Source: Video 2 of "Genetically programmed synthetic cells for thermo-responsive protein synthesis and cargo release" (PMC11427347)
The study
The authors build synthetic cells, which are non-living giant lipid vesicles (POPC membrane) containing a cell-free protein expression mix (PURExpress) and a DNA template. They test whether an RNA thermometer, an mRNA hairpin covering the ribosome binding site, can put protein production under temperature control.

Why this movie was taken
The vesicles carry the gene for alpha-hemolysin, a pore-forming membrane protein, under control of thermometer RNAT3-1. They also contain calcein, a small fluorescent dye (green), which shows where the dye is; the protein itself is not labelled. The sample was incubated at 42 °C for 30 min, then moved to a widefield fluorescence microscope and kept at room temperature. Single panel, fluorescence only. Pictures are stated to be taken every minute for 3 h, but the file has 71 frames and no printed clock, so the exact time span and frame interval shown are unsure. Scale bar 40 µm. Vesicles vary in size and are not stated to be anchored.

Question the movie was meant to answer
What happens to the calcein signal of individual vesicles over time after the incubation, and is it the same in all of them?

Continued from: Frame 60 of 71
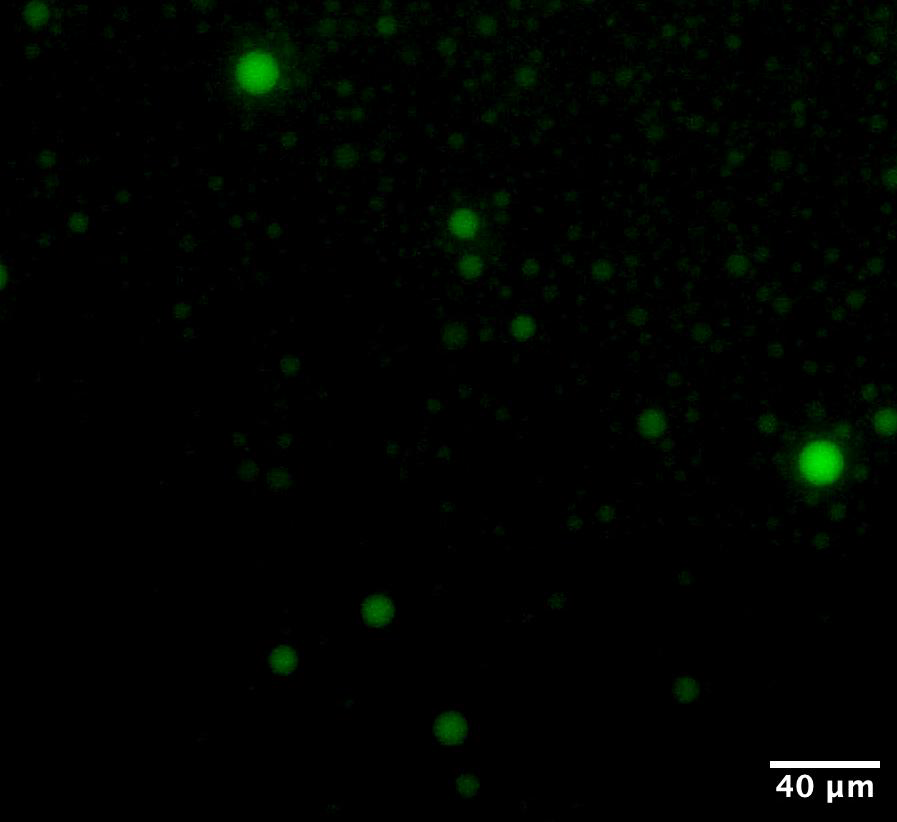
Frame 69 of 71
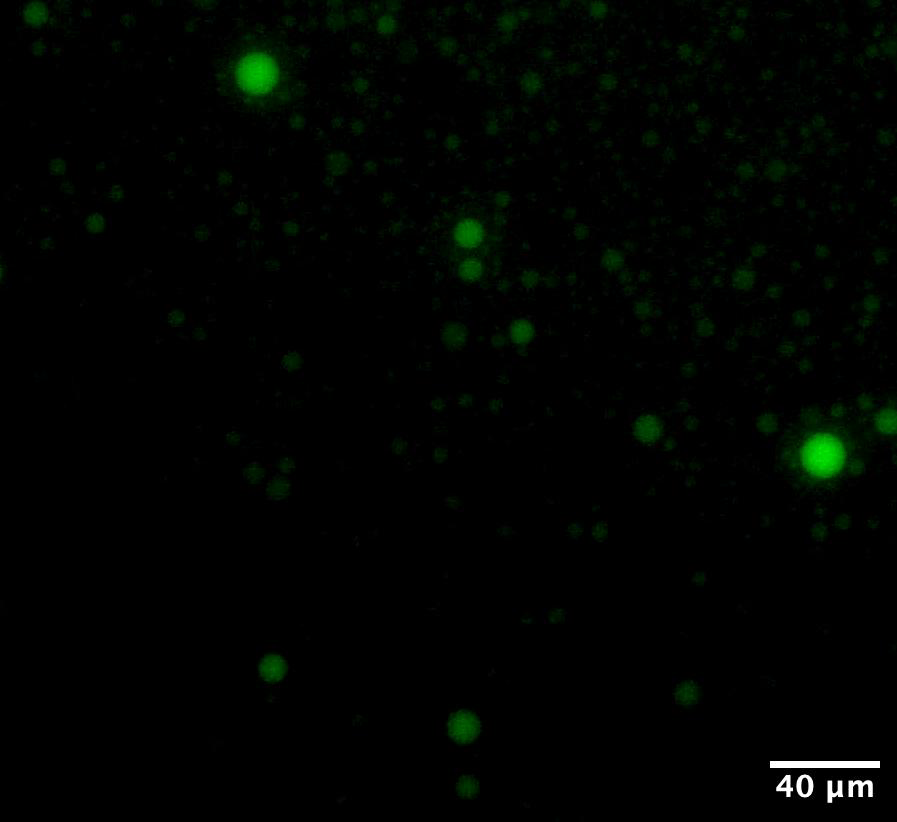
A tenth synthetic cell has clearly emptied, ending the long quiet stretch among the larger vesicles. This isolated vesicle, about 12 µm across in the sparse lower region, stays round and nearly full through frame 67, leaves only a faint trace at the same place in frame 68 and is gone by frame 69. That makes it the second vesicle with a brief dim stage, holding about 6% of its former signal, so emptying can be caught part-way but still finishes within about two frames. No larger neighbour could hide or absorb it, so its calcein probably escaped through many alpha-hemolysin pores or a ruptured membrane.

This loss further weakens the idea that the pore-prone vesicles had been used up. Its lateness is also informative: in other work, added hemolysin is given about 30 min to form heptamers (PMC5666378), so a pore explanation may need something slower, perhaps residual translation through an imperfectly closed hairpin or gradual osmotic stress. Random rupture needs no such delay.

A nearby vesicle of similar size and brightness remains full, as do the two brightest, so neither size nor shared surroundings sets each vesicle's fate. Most trackable vesicles still retain dye, without fast progressive fading.

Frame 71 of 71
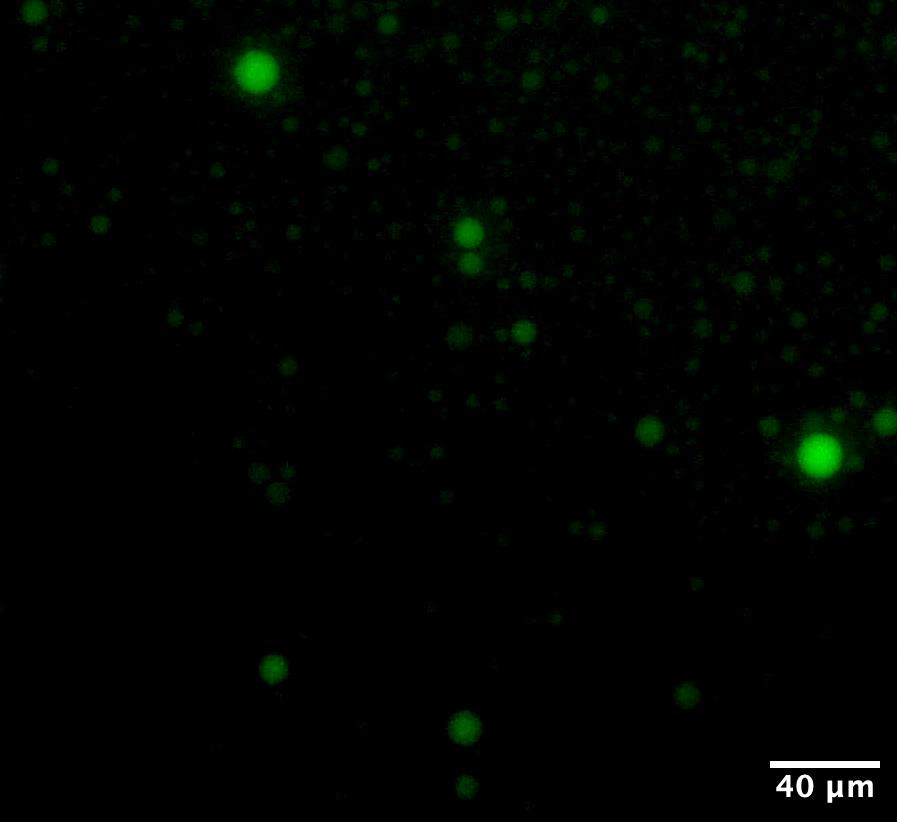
A further synthetic cell has lost its calcein in the very last frame, probably the eleventh clear loss. This vesicle, about 8 to 9 µm across in the crowded region right of centre, is still round and similarly bright in frame 70 and absent in frame 71, while its neighbours remain. No large vesicle sits beside it to hide or absorb it, but with no later frame, a brief loss of focus cannot be ruled out.

Small and large vesicles have therefore emptied both early and late, and failure had not stopped when the movie ended.

Over the whole movie, release is individual and nearly all-or-none: long retention, then loss within a frame or two. Of the fifteen brightest vesicles at the start, six emptied and nine, including the two brightest, stayed full. That fits unequal alpha-hemolysin production with a threshold for pore-driven emptying or bursting. But in the study's companion movie, synthetic cells making a green fluorescent protein and no hemolysin also vanish one by one between frames. Abrupt loss alone is therefore not evidence of pores, and the movie cannot separate them from spontaneous rupture or show that the thermometer caused it.

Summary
Each synthetic cell is a lipid vesicle carrying calcein and a cell-free mix that should transcribe the alpha-hemolysin gene. The RNAT3-1 hairpin is designed to block translation until heat melts it, so the protein was probably made mainly during the 42 °C step, before imaging. Assembled pores would let calcein out.

At frame 1, filled vesicles ranged from a few micrometres to about 16 µm across. Individual vesicles then emptied abruptly. Five of 8–11 µm lost their dye around frames 4, 9, 13, 15 and 20, and three of 14–16 µm around frames 28–29, 37 and 40, with an 8–9 µm one at frame 39. Three smaller ones were probably lost at frames 42, 50 and 52. After a quiet stretch, a 12 µm vesicle emptied over frames 68–69 and probably an 8–9 µm one at frame 71. Of the fifteen brightest vesicles, six emptied and nine, including the two brightest, stayed full. The 71 frames span about 70 min at one per minute, or up to 3 h if sampled more sparsely.

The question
Calcein is not lost equally or together. Most trackable vesicles keep a nearly steady signal, while about eleven clearly lose theirs individually, each holding it until the end and then losing it within a frame or two. Comparing frames 1, 37, 51 and 71 shows the large vesicles disappearing one by one beside full neighbours; frames 27–29 and 67–69 show the two brief dim intermediates. Survivors drift down slowly, by about 10% in the brightest and 20% in dim ones, which bleaching and a falling background could explain; a very slow leak is not excluded.

The movie answers clearly that the response differs between vesicles. It answers only partly what happens to each one. The number of small vesicles that can be detected falls by roughly a quarter to a third, even after allowing for the slow dimming, but they drift and defocus, so their losses cannot be counted one by one. It does not show the cause: the protein and membrane are unlabelled, and there are no unheated or gene-free vesicles here. The study's companion movies show synthetic cells making a green fluorescent protein instead of hemolysin. In the brighter of the two, probably the 42 °C one, at least eleven vesicles also vanish in one step. Spontaneous rupture is therefore a real alternative, although heating and imaging differ too much to compare rates.

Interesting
1. Emptying is nearly all-or-none. Pores may assemble cooperatively or trigger osmotic bursting, but vesicles without hemolysin vanish just as abruptly, one of them also through a dim round stage. I am confident of the abruptness, not the mechanism. Faster imaging with a membrane dye and a co-encapsulated large dextran would help: pores should release calcein only, rupture both.

2. Losses occurred at frames 68–69 and 71, long after heating. Residual translation, slow osmotic stress or spontaneous rupture could explain this. Confidence is low, with only two events. Adding a membrane-permeant translation inhibitor after heating, varying external osmolarity, and heating vesicles that encode an assembly-deficient hemolysin would separate these.

3. A dim vesicle about 10 µm across, below the central pair, stays dim from frame 1 to 71, while a neighbour of similar size is clearly brighter. It declines only about as much as other dim vesicles. It may have been poorly loaded, or have leaked during heating and resealed; a different focal height is also possible. The persistence is fairly certain, the cause is not. Imaging from before heating, with confocal sections and a second, impermeant volume marker, would test it.

